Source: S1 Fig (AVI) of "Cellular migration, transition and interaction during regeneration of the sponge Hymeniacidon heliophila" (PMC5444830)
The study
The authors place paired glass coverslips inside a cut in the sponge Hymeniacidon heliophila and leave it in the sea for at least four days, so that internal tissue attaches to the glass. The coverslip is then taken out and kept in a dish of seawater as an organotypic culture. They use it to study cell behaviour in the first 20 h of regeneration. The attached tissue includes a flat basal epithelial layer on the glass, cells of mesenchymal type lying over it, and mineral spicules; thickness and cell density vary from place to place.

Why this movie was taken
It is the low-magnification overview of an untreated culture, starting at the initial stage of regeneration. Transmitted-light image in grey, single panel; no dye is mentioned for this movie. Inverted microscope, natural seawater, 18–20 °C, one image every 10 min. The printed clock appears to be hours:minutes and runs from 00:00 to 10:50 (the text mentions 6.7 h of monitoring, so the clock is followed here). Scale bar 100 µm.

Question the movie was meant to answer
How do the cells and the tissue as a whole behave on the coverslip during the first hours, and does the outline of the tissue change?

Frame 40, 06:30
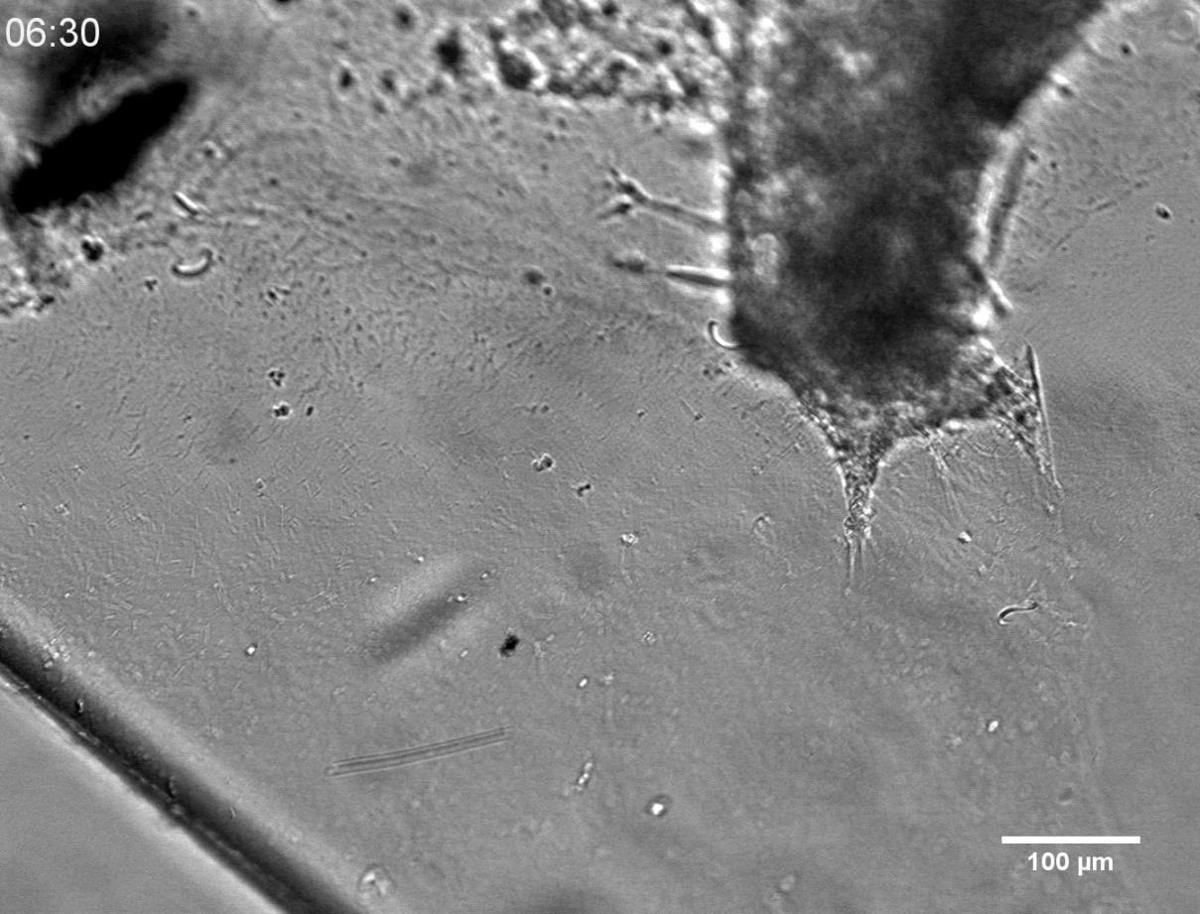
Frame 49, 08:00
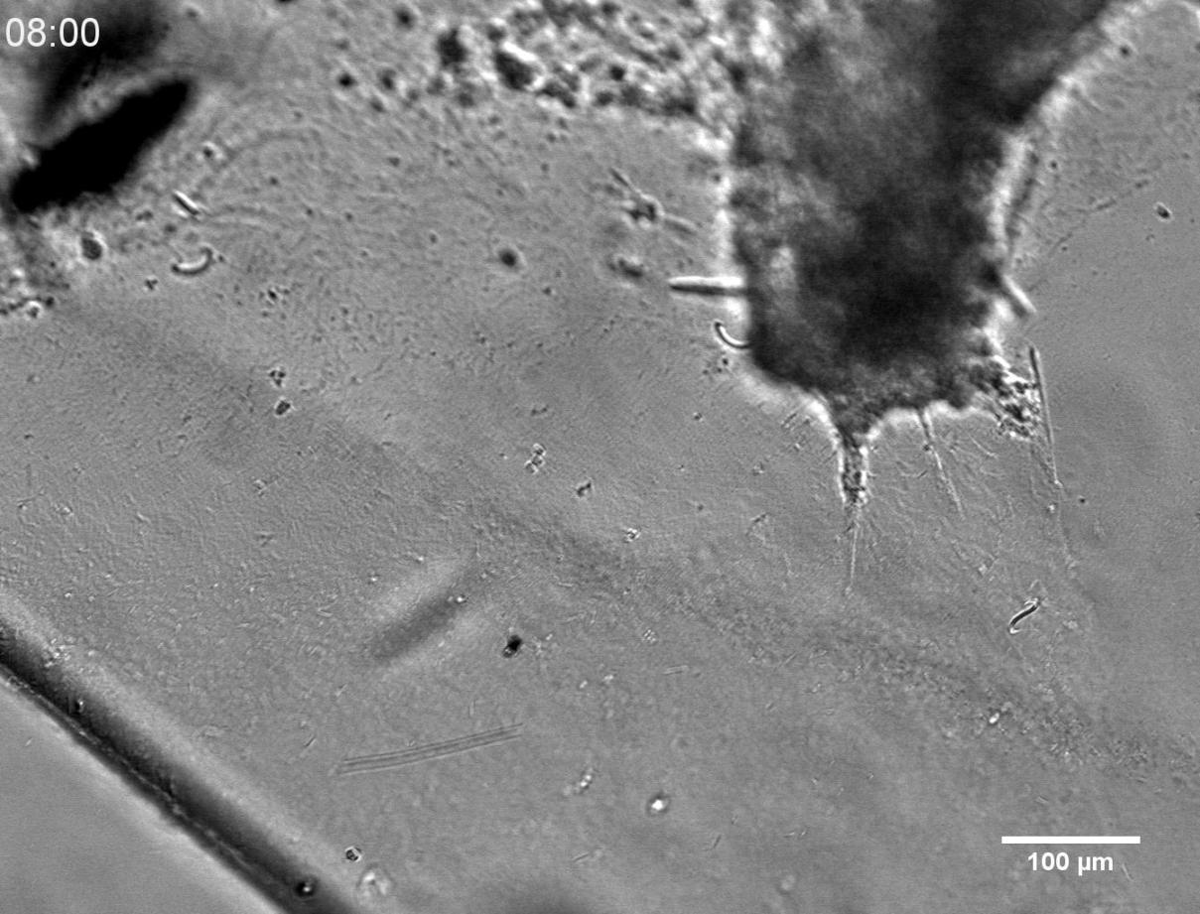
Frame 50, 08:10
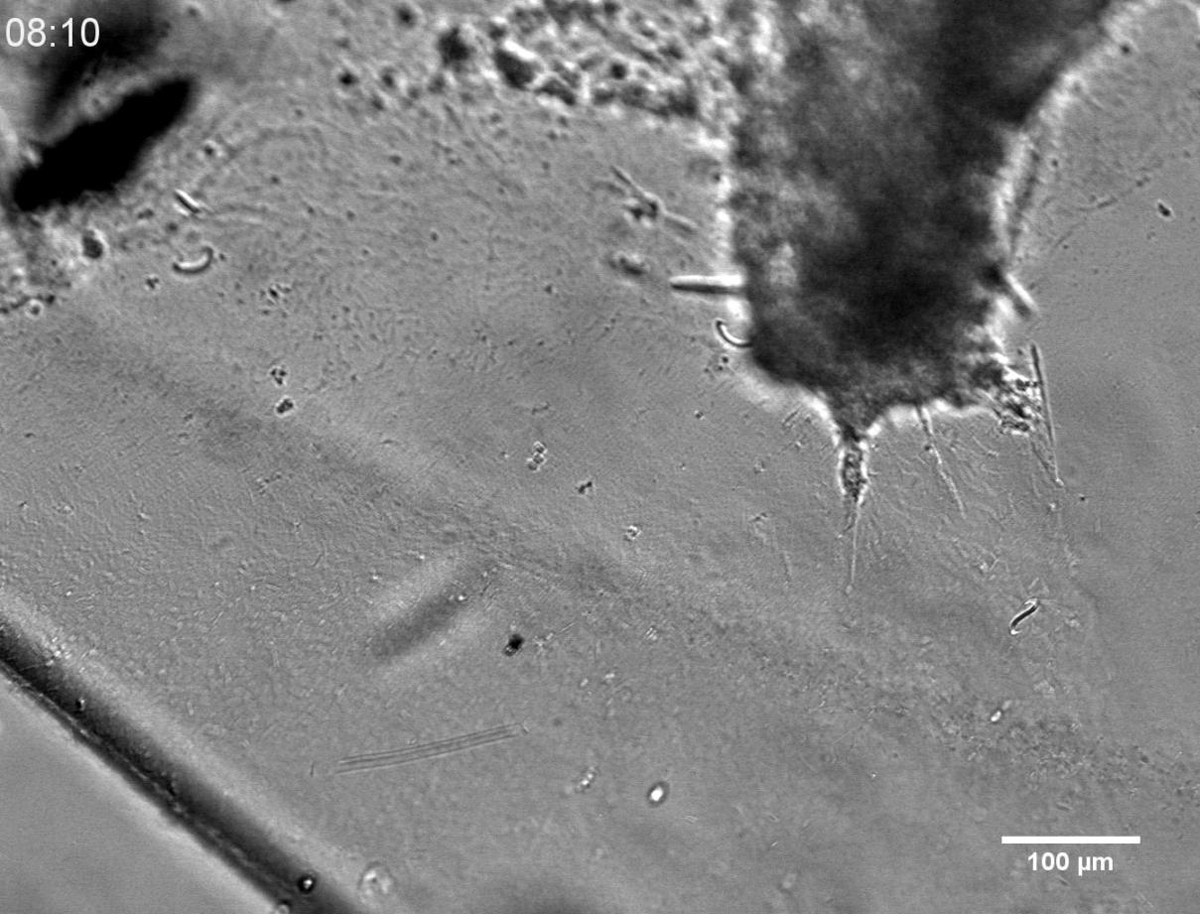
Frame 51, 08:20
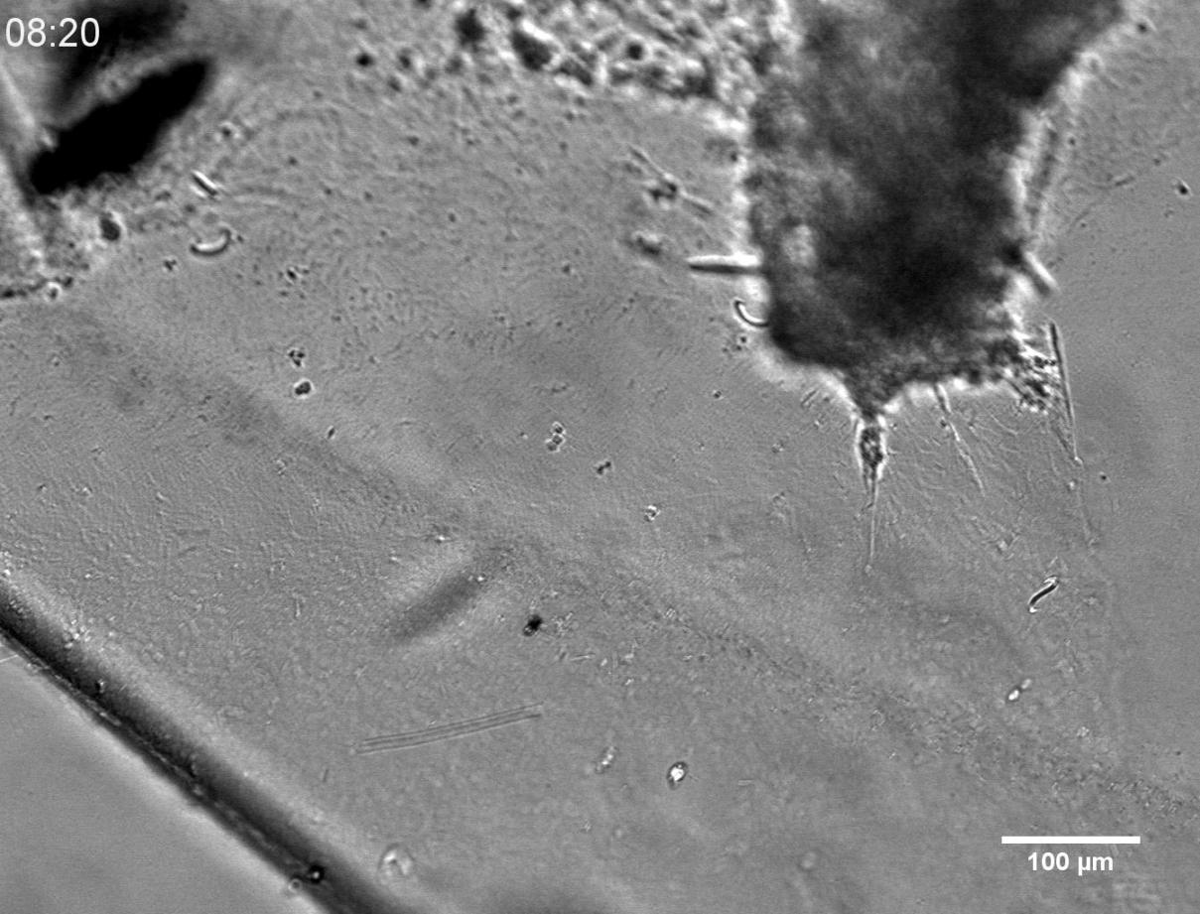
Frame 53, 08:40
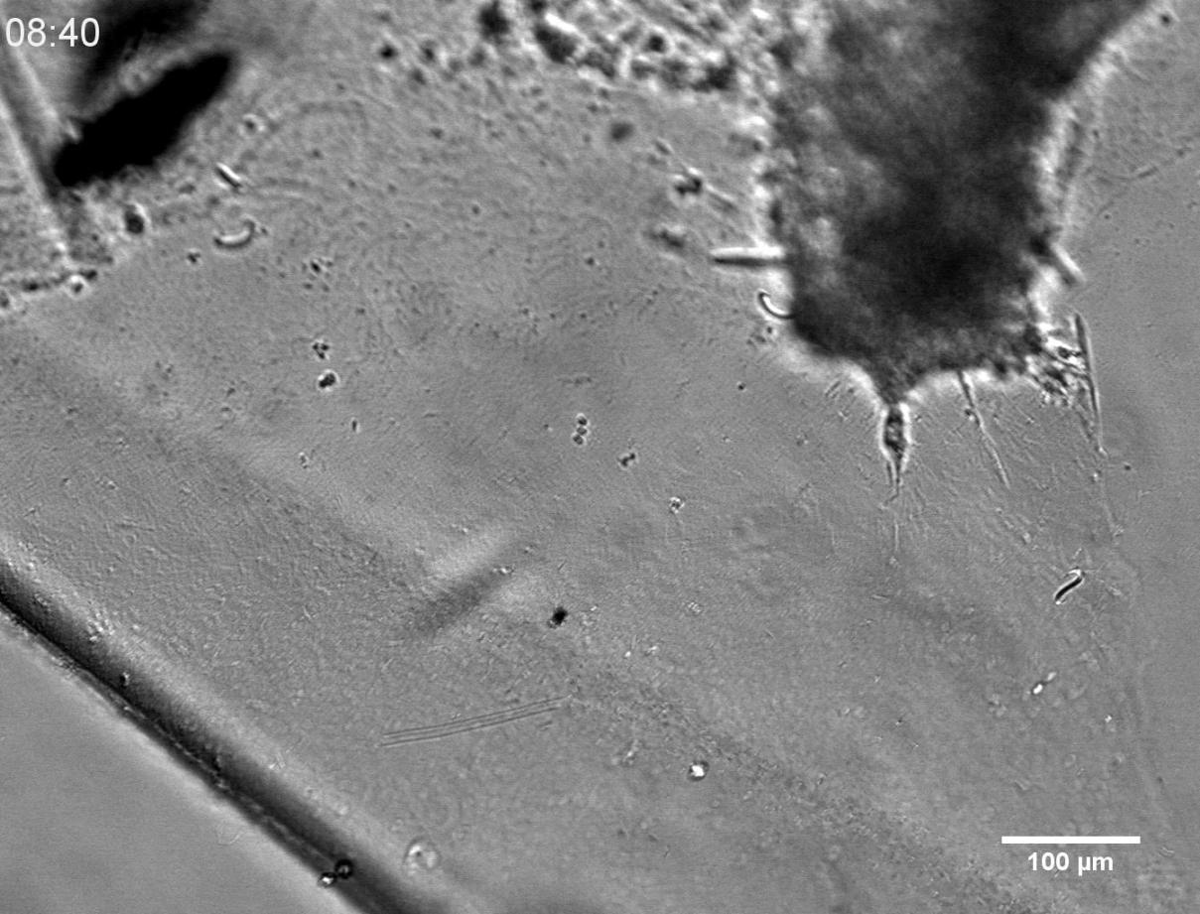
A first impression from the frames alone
A granular front travels from the tissue to the coverslip edge and may be a microbial band following an oxygen gradient. From about 05:10-05:50 a long, faint, stippled line lies beside the body. It moves outward at roughly 2 µm/min for hours, passes debris without displacing it, becomes more nearly parallel to the coverslip edge and ends as a broad granular zone there by 10:10-10:50. The notes leave it as a film or out-of-focus object. In other preparations, swimming microbes in a confined layer gather at a preferred oxygen level and form moving bands. If oxygen enters at the coverslip edge and the compact sponge body consumes it, such a band would drift away from the tissue toward the edge. Rods and particles appear near the edge late in the movie, which fits but does not prove this. If correct, the culture's oxygen supply changes during the recording and could influence the late slowdown and widening. Other explanations are a moving matrix film, a meniscus or a loose membrane.

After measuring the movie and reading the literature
A moving front, probably of swimming microbes
In one recording of a sponge culture, a faint line of constantly replaced specks sweeps past the tissue and gathers at the coverslip edge; it is most likely a band of swimming microbes, perhaps following oxygen, but neither swimming nor oxygen was measured.

Three things the interpretation needs cannot be tested in this file: swimming (one image per 10 min), oxygen, and a sterile or tissue-free control. One test that could be run, whether speck activity differs across the front, was inconclusive: the edge side was busier in 2 of 4 frames.

What is seen is solid but single: one front in one movie. A granular line moves hundreds of micrometres over glass while debris stays put. Its tissue-side limit goes from 314 µm from the coverslip edge at frame 49 to 142 at frame 56 and 86 at frame 65, fast and then slow (2.3-2.9, later mostly 0.8-0.9 µm/min). It starts earlier than the first reader wrote: on the right of the body it is traceable by about frame 26-30, and it later lies on both sides of the body tip. It passes the body rather than leaving its flank.

The line is not a rigid film. In 0 of 51 patches did the specks move outward together between frames, while the same texture injected as a sliding film was found in 51 of 51. Specks are dense in the band and almost absent beyond the glass. They become commoner ahead of it before it arrives (1.45 to 5.22 per 10^4 µm²), and the glass behind returns to its earlier level (3.30 and 3.06). Short rods are visible nearby, and rod-like and curved bodies rearrange in one of five other movies, S4. I infer motile microbes, about 80%.

Oxygen is a fair guess, about 50%. The band slows and gathers at the edge, and known aerotactic bands sit at comparable distances and move closer as cells increase. Much stands against the simplest version. In 10 of 10 usable frames the front is farther from the edge at the strips nearer the body, the reverse of a bulge driven by a sponge sink. Its turn towards the edge occurs around frames 50-51, when the slip or stage shifted. Methods describe tissue uppermost in 50 ml of open seawater, so confinement and depth are unresolved. No measurement links it to tissue slowing.

Fig 5 ends at 06:40 and shows contraction only; Figs 2, 3, 9, 13 and 15 mark no such band, and the searched text does not mention it. None of five opened movies repeats it, though none is a fair test. Covered Dictyostelium gives a slow outward front by measured hypoxia. What is left as new is one unremarked case, chiefly a warning about culture conditions.

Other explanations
1) Moving matrix film or membrane: about 7%. Against: 0 of 51 patches carried outward, control 51 of 51; rear zone returns to its earlier level. The control injects an undeformed texture on a quiet background, so a film that deforms fully within 10 min is not excluded.
2) Meniscus, drying or optical line: about 7%. For: paired dark and bright edge, motion to the glass edge. Against: granular and self-replacing, rods nearby, slip immersed in 50 ml, glass texture unchanged afterwards.
3) Drift or focus artefact: <2% as the cause. Against: background is static while the front moves, and it moves outside frames 46-53. But the shifts at 46-53 coincide with the speed-up and the turn and may have caused them.
4) Sponge cells or epithelial edge advancing: about 3%. Against: no patch persists between frames.
5) Passive particles in a flow or convection front: about 3%; gives turnover but not easily a sharp band that moves steadily for hours.
6) Within the microbe reading, another cue (tissue-released nutrient, sulphide, pH, self-made nutrient gradient): about 30%; equally compatible with the texture. Bacteria and small protists cannot be told apart here.

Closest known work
Nearest: PMC6525433 (opened in passages), Azospirillum aerotactic band about 406 µm from a meniscus, 132 µm wide, nearer with more cells. Same: narrow band hundreds of µm from an edge. Differs: pure culture in a capillary, settles in minutes, and oxygen is the known cue.
PMC8378850 (opened in passages): covered Dictyostelium forms a ring moving out at 1.2 ± 0.3 µm/min in a 50 µm gap, oxygen measured. Same: slow outward front under glass. Differs: crawling amoebae on a surface.
Not opened, abstracts only: PMC8536744 (E. coli bands from self-made nutrient gradients), PMC6208388 (epithelial cells escaping hypoxia), PMC9998039 (mixed motile bacteria around cable bacteria), PMC13582140 (later study of this sponge's regeneration).
Left as new: only that such a front seems to occur, once, unremarked, in a sponge explant recording. No earlier report came up in the searches made.

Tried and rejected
Front finding on the intensity derivative locked onto debris in many frames. Activity-band limits before frame 49 are unreliable. Guided tracking stuck on debris, so its angles are not used, only its kymographs. Patch correlation without background removal gave 0.44 from static glass. The ±18 µm search of a check could not see a film moving at the fast-phase speed. A wider search gave 0.29-0.31 with the maximum at zero shift, and 13 of 51 patches above their own null by 0.1: leftover static texture, not outward motion, as the directional test showed 0 of 51. Edge-side and tissue-side densities in a check are not used for asymmetry, since the edge-side area near the glass includes the band. Parallax did not fix the depth. Activity maps of S3, S4 and S7 are dominated by cell movement.

